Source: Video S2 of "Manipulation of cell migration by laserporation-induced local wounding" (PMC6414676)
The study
The authors use a focused laser pulse on a carbon-coated coverslip (laserporation) to open a small pore in the membrane of single Dictyostelium discoideum cells. They film how the cells behave afterwards and test which signals are involved.

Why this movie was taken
It extends the single-cell wounding experiments to a multicellular setting. During development, Dictyostelium cells move by chemotaxis towards an aggregation centre, attached side by side and end to end in a stream. This stream heads to the right. One cell, outlined in white, is wounded at its anterior region; a white dot marks the laser spot. The view is transmitted light, with no fluorescent marker; the cells are presumably wild-type AX2, lightly flattened under agarose. It is a single panel with a printed clock running from 0 to 404 s, about 2 s per frame. No scale bar is seen in the frames checked.

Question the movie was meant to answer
How does a cell within a stream behave after a local wound at its front, and what do its neighbours do?

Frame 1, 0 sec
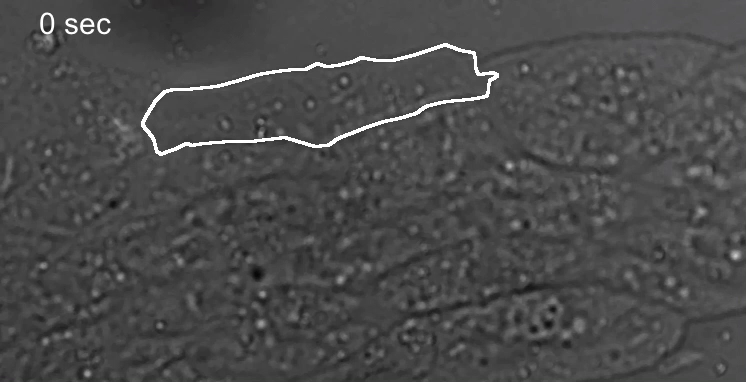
These are aggregating Dictyostelium amoebae, migrating together as a stream towards the right. In such streams, starved cells generally relay pulses of cAMP: each cell senses the signal, builds an actin-rich front facing it, contracts its rear with myosin II, and releases more cAMP for the cells behind. Adhesion proteins hold cells side by side and head to tail, so each front usually rides on the rear of the cell ahead.

The outlined cell looks typical of this state: it is long and narrow, lies along the stream's margin with one flank facing open medium, and its front abuts the broad cell ahead. Vesicles and granules collect mainly in its middle, next to the neighbour beneath. Its rear is mostly clear, and so is its leading tip, where an actin-rich zone may exclude organelles. Its neighbours are similarly packed, so many of their shared borders are hard to trace; one cell lower in the stream carries a cluster of vacuoles.

No laser mark or visible damage appears yet, so I read this as the unwounded baseline. A pore at the front would probably let calcium in and demand rapid resealing. The experiment asks whether that local injury overrides the chemotactic pull and adhesion to neighbours, making this cell retract or reverse, and whether the others keep moving.

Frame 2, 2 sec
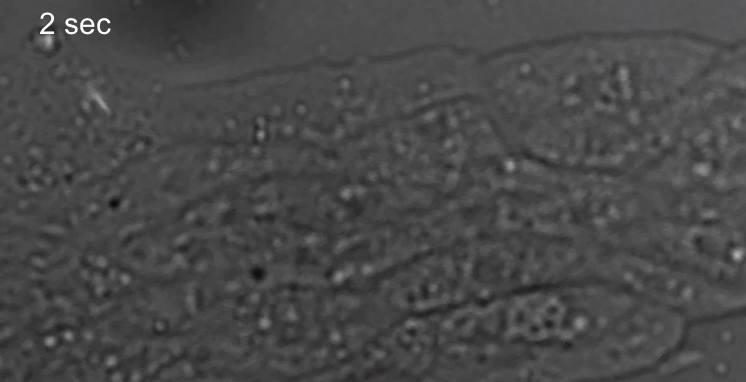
The wounded-to-be cell is still in its unwounded, polarised state: its front keeps contact with the broad cell ahead, and neither a laser mark nor retraction is visible. With the tracing gone, its plasma membrane shows as a smooth edge facing the medium, and part of its border with the neighbour beneath can now be followed. Its leading tip remains nearly free of granules, as expected if an actin meshwork there excludes organelles.

Neither cell border has moved detectably, but individual granules have shifted by small, unequal amounts, which suggests intracellular transport and jostling rather than travel of the whole cell. Two seconds is too short to judge the stream's speed.

In the lower cell, the dark-centred vacuoles look softer and its rounded front stays put; because fine detail softened across the whole field at once, this says nothing about the vacuoles themselves.

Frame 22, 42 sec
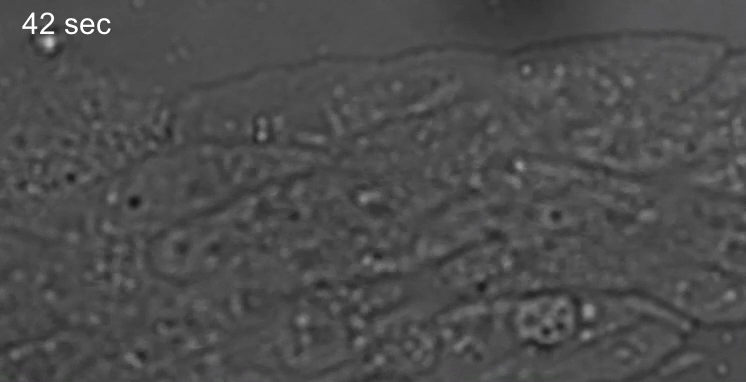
The marginal cell has now been wounded: the laser dot appears over its granule-poor front at 16 s, yet 26 s later the cell has neither clearly retracted nor reversed. Its front still meets the cell ahead and no contents spill out, which fits a small pore, though sealing itself cannot be seen. Other work shows that calcium entry drives membrane repair and brief actin assembly at such pores.

Granules and streaks now lie around the laser site. Probably the organelle-excluding actin meshwork has loosened and cytoplasm has moved in, an early loss of front character. The neighbour pushing beneath could look similar, since their shared border has blurred.

The neighbours keep streaming: a dark granule and a rounded cell rear behind creep steadily forward, so the injury has not halted them. The lower cell's blunt front has become pointed, a change already under way at 16 s and probably ordinary protrusion. Its vacuoles look more compact, but focus changed around then.

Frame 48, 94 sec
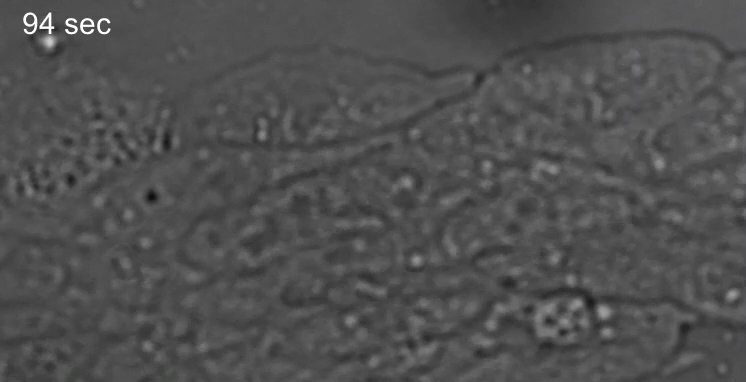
The wounded cell is now reorganising its polarity: its front shrinks while its free flank swells behind the wound. The front tapers to a thin tip and slips back slightly, still attached by a dark notch to the cell ahead. From about 60 s, the membrane facing the medium bulges over the cell's middle and rear, forming a smooth, faint-edged dome by 94 s.

Probably actin protrusion has been suppressed at the injured front and restarted on the flank, away from the wound. Alternatively, contraction or the neighbour beneath may be squeezing cytoplasm backward. That neighbour's border, now traceable up to the notch, suggests it contributed some of the streaks I tentatively attributed to loosened actin. The rear has not clearly reversed.

The stream continues: the dark granule and rounded cell rear behind advance, as does the lower cell's vacuole cluster. That cell's pointed front has turned blunt again without advancing, so the point was only a transient shape change.

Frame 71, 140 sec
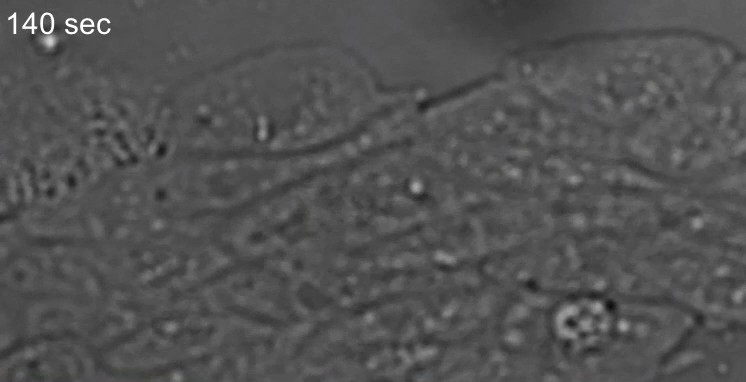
The wounded cell is now withdrawing its front and losing its place at the head of its file. Its tapered tip slides steadily back along the neighbour beneath, by about a sixth of the cell's starting length since 94 s, and a stretch of dark margin between it and the cell ahead now faces the medium. Contact ahead therefore appears to be lost, while the flank contact beneath holds. The cell does not spill its contents or collapse, so the retreat looks like an organised response rather than lysis.

The flank dome scarcely expands further but steepens at its front, as cytoplasm gathers in the middle of the cell. Its inner border only begins to sag into the stream, so this is still mainly shortening from the front. The speckles behind it and a bright pair within its outline stay fixed, apparently on the substrate, and say nothing about its rear. Lost protrusion with cortical tension could drive the retreat. A myosin II purse at the wound is less likely, because escape from wounds also occurs without myosin II (PMC9895069); neighbour pressure could contribute.

The neighbours keep creeping forward, including the lower cell's vacuole cluster. That cell's front sharpens again and now advances slightly, so its shape changes look like repeated protrusion, not an isolated event.

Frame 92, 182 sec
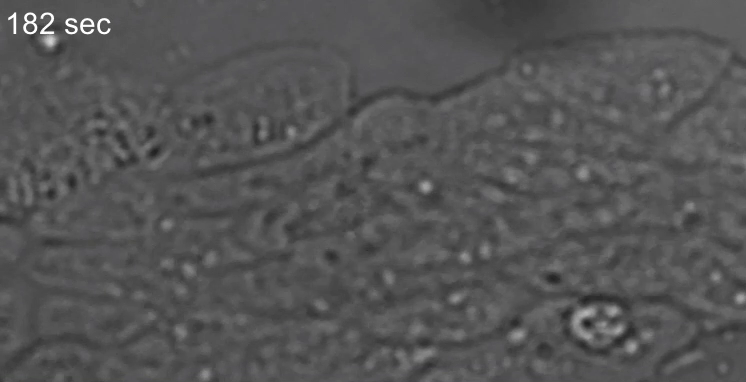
The wounded cell has now pulled its injured front completely back into the cell body, and its neighbour beneath has moved into the vacated margin. The thin tip disappears by about 168 s; after that, the remaining steep front recedes only slowly. The flank dome does not grow to match. Instead the border with the neighbour bows into the stream under the cell's rear half, and from about 165 s its trailing end can be followed farther back. Cytoplasm is therefore being shifted inward and toward the rear, perhaps the start of a reversal. A new protrusion there or displaced cytoplasm could each produce this, and stored cytoplasm could equally explain the static dome.

As the tip leaves, the neighbour's edge rounds outward into the medium just behind the cell ahead. It may be protruding actively, or simply relaxing once the overlying tip is gone. Either way, the stream's margin stays continuous.

Farther in, the lower cell's vacuole cluster and a dark granule keep advancing, while its pointed front blunts again. The injury therefore appears to halt the forward travel of one cell, without visibly halting the others.

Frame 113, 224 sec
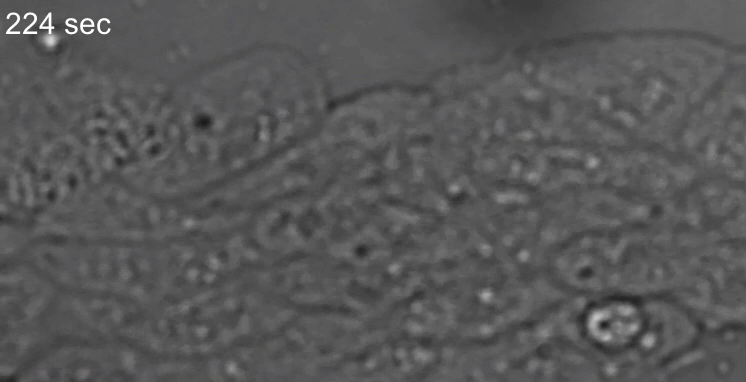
The wounded cell is now shifting bodily away from its injured side. Its steep front slips back over the neighbour beneath, while its inner border bulges deeper into the stream and the pointed corner of its rear creeps backward along the stream's edge. The rear corner moves at least as far as the front, so the cell is no longer merely shortening. Isolated Dictyostelium wounded at the front retract and extend a new pseudopod at the old rear (PMC9895069); the growing rear corner fits that, though cytoplasm pressed into space left by advancing neighbours could look alike. The flank dome narrows, so it is probably not the new front. Small dark bodies in the cell's middle come together as one darker spot; vesicle clustering, fusion or a focus shift could explain this.

The neighbours keep the stream's edge closed. The cell beneath gains more exposed margin as the wounded cell withdraws, and from about 210 s a faint, thin edge bulges outward just ahead of it, partly covering the former dip. This suggests a small actin-driven protrusion, though I cannot assign it to one cell.

Deeper cells still advance: dark granules and the vacuole cluster move forward, and a rounded rear becomes traceable behind one granule, consistent with a cell pulling up its tail.

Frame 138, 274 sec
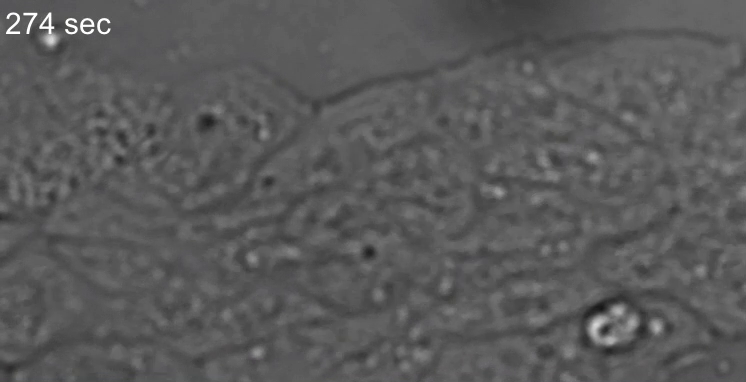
The wounded cell keeps moving rearward and into the stream, losing its flank dome as it does so. The dome's rounded shoulder flattens into a slope down to the notch with its neighbour, and the notch slips back. At the same time the cell's inner border sinks further and its rear corner edges backward, so the cytoplasm leaving the dome probably feeds the rear and inner side. This favours passively stored cytoplasm in the dome over an active front there. The middle dark spot stays in place while the cell's outline moves round it.

The neighbour beneath gains margin: its edge straightens, and the dip ahead of it disappears by 274 s. Protrusion or relaxing tension could smooth it.

Deeper in the stream, the cell above the vacuole-bearing one draws its rounded rear and dark granule clearly forward, as expected if myosin II retracts its tail. The lower cell's vacuole cluster pauses while its front extends modestly, so protrusion and bulk movement are not tightly coupled there. The stream advances past a cell that now moves against it.

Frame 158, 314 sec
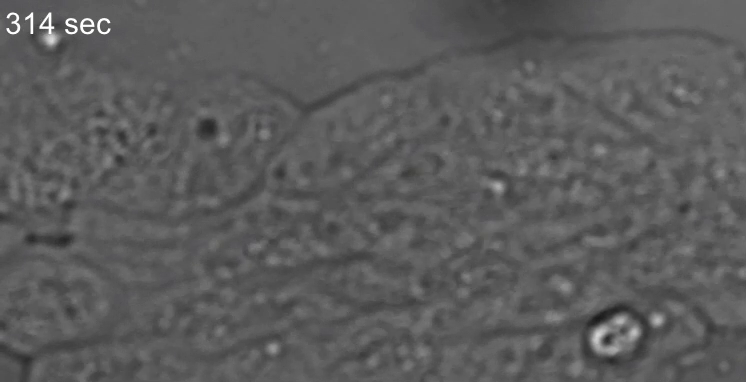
The wounded cell continues its slow reversal, wedging its rear between the stream's outer edge and the neighbour beneath. Its dome sinks a little further and its notch slips slightly back, while the rear corner moves back along the stream by more than the front retreats. Its inner border is now traceable as a steep front curving into a long underside. Cortical tension probably rounds the injured end, although the neighbour's pressure could shape the same curve.

The neighbour beneath keeps occupying the vacated margin. A small bump shifts forward along its free edge between 288 and 294 s, leaving a shallow dip ahead of it that fills in again by 314 s; a thin lamella could do this.

Near the wounded cell's rear corner, a dark slit appears at a cell junction by 288 s and lengthens, while a neighbour below it takes on a rounded outline. This probably marks local separation, as cells moving in opposite directions pull on their contact, though trapped fluid or debris is possible.

Deeper, a dark granule creeps forward before fading, probably out of focus. The vacuole cluster remains nearly stalled and its cell's front blunts again, so progress in the stream is uneven.

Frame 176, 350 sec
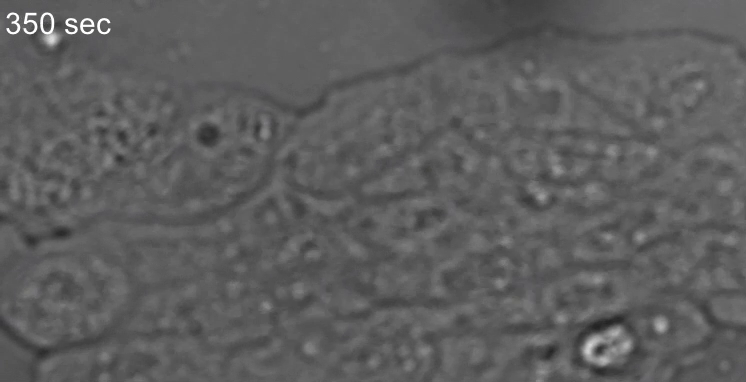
The wounded cell's travel has almost paused: its blunt front recedes only slightly and its rear corner stays beside the dark slit, while the underside near the rear still settles deeper into the stream. The tail of a neighbour ends just there, so that cell may be blocking the wounded cell's path; probably the two must separate before it can go farther. The middle dark spot holds its place.

From about 338 s, a short ledge persists at the notch, and the cell ahead shows a rounded rear border. It may be drawing up its tail and loosening contact, though a thin lamella could also form the ledge. What I called the neighbour beneath now appears to include at least two cells here.

The slit breaks into small dark spots instead of widening, so separation there is limited. The rounded cell below edges forward, while medium occupies more of its outer rear.

The lower cell's vacuole cluster drifts slightly backward and sideways although the cell's front holds, suggesting internal redistribution or a local pause.

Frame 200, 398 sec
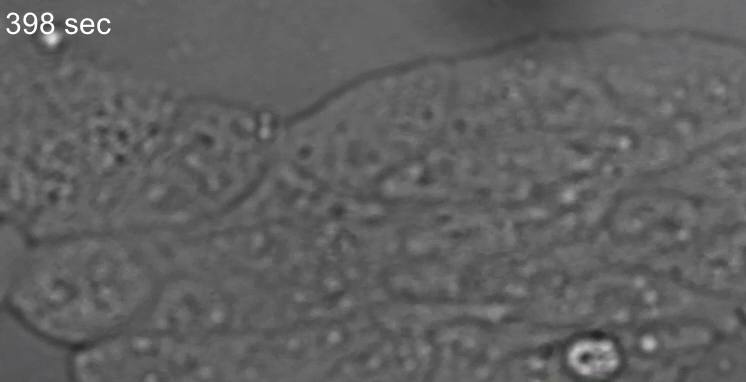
The wounded cell resumes its reversal: between about 354 and 380 s its rear corner advances backward past the site of the slit and meets the rounded cell below. Its dome sinks and its notch slips rearward meanwhile, so the cell moves against the stream and stays as long as before. The neighbour's tail that ended there is no longer traceable, which may have freed the space; whether the rear pushes with actin or merely fills the gap is not visible.

Between 358 and 366 s its central dark spot vanishes while nearby granules remain. The spot formed from merging bodies, so it may have been a contractile vacuole, which swells and then empties quickly in Dictyostelium; loss of focus is also possible.

The neighbour's ledge smooths into a continuous convex margin by 382 s, so it was transient. At the wounded cell's rear, the dark spots give way to one continuous border with the rounded cell, as the two come into contact. That cell advances clearly, baring more medium behind it, so the two pass each other in opposite directions.

The lower cell's vacuoles and bright granule shift back and outward and its front narrows without advancing, while the rear of the cell ahead moves away. Neighbours probably squeeze it sideways as it lags.

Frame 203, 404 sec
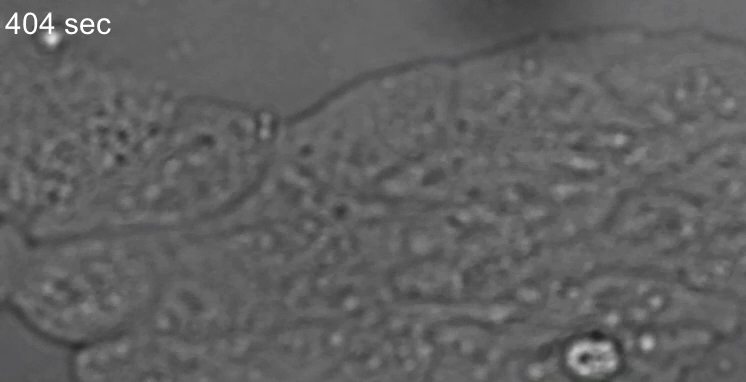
The wounded cell holds its outline over these last six seconds, with its blunt front, notch and pointed rear corner unmoved. This is too brief to tell whether its reversal has ended.

Inside the deeper neighbours, granules shift independently while the traceable cell borders hold their places. A few bright granules near the lower cell edge forward, whereas others only change shape or brightness, so this is mostly intracellular transport and cytoplasmic jostling, with some focus change. The rounded cell beside the wounded one's rear also pauses.

By the end of the movie, the wounded cell is intact, has withdrawn its injured front and has extended its rear side against the stream's direction. Lost protrusion at the injured front with new extension at the opposite end probably explains this, though neither actin nor myosin is visible and passive filling of space left by neighbours cannot be excluded. Its neighbours fill the vacated margin and move on unevenly, suggesting that the injury response stays largely local. Whether the cell later repolarises and rejoins remains open.

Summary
Streaming Dictyostelium cells generally follow relayed cAMP, pushing actin-rich fronts forward, contracting their rears with myosin II and adhering to neighbours. At 0 s the marginal cell was long, with its front against the cell ahead. The laser dot appeared near that front at 16 s, and by 42 s the cell had not clearly retracted. Between about 60 and 94 s its free flank bulged while the front tapered. The tip lost contact ahead around 140 s and was gone by 168 s. The cell then moved rearward: its blunt front kept receding slowly, the dome sank, its inner border bowed into the stream, and its rear corner crept back along the neighbours from about 165 s, pausing around 318–354 s and resuming until about 380 s. Lost protrusion at the wound with new extension at the opposite end probably drove this, though passive filling of space could contribute and neither actin nor myosin was visible. Neighbouring cells occupied the vacated margin by 182 s, and a rounded follower advanced between 350 and 398 s. Progress deeper in the stream was uneven, and the vacuole-bearing cell stalled after about 224 s.

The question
The movie largely answers this. After the anterior wound, the cell withdraws its front and gives up contact with the cell ahead (94, 140 and 182 s), then shifts against the stream (182–404 s). Between 182 and 404 s its rear corner moves back about 0.3 of its starting length while its front recedes about 0.2, so it travels rather than only shortens. This agrees with the legend for the stream experiment, which reports reversal, and with isolated cells, which when wounded in front extend a pseudopod at the old rear and escape without needing myosin II (PMC9895069). Its neighbours do not visibly retreat; they fill the gap and several continue forward (182, 224, 314 and 398 s). The speckles behind the cell and a bright pair inside its outline are fixed to the substrate or optics, so they say nothing about its movement; they also partly hide its outer rear edge, where a new pseudopod would be hard to see. Membrane resealing is invisible, and one cell without an unwounded control cannot prove cause.

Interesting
1. The wounded cell retreats late and at two speeds: little change by 42 s, then about 30% of its starting length per minute from 94 to 158 s, and only about 5% per minute after 168 s. Isolated wounded cells in the companion movies have retracted and begun new protrusions within about 20 s of the pulse, and pores like these close within 2–4 s (PMC5964096). Resealing is therefore unlikely to set the delay; adhesion, crowding or the cAMP pull could. The timing is fairly certain, the mechanism is not. Image calcium, actin and myosin II, and repeat with sham pulses and adhesion mutants.

2. Small dark bodies in the wounded cell merge into one spot around 224 s, which disappears between 358 and 366 s. This could be a contractile vacuole filling and emptying. Confidence is low to moderate because of focus. It matters because this organelle lies at the rear of streaming cells and may release cAMP there (PMC9344532), so a reversing cell might have to relocate it. A dajumin-GFP marker and z-stacks would test it, comparing position and cycle times with unwounded cells.

3. The lower cell's loose vacuole cluster (0 s) compacts into a smooth, round refractile body (224–404 s) while that cell lags. This could be vacuole fusion, autophagy or an engulfed body. The change in appearance is clear; its identity and any link to lagging are guesses. Use membrane dyes, Atg8 and lysosomal markers.

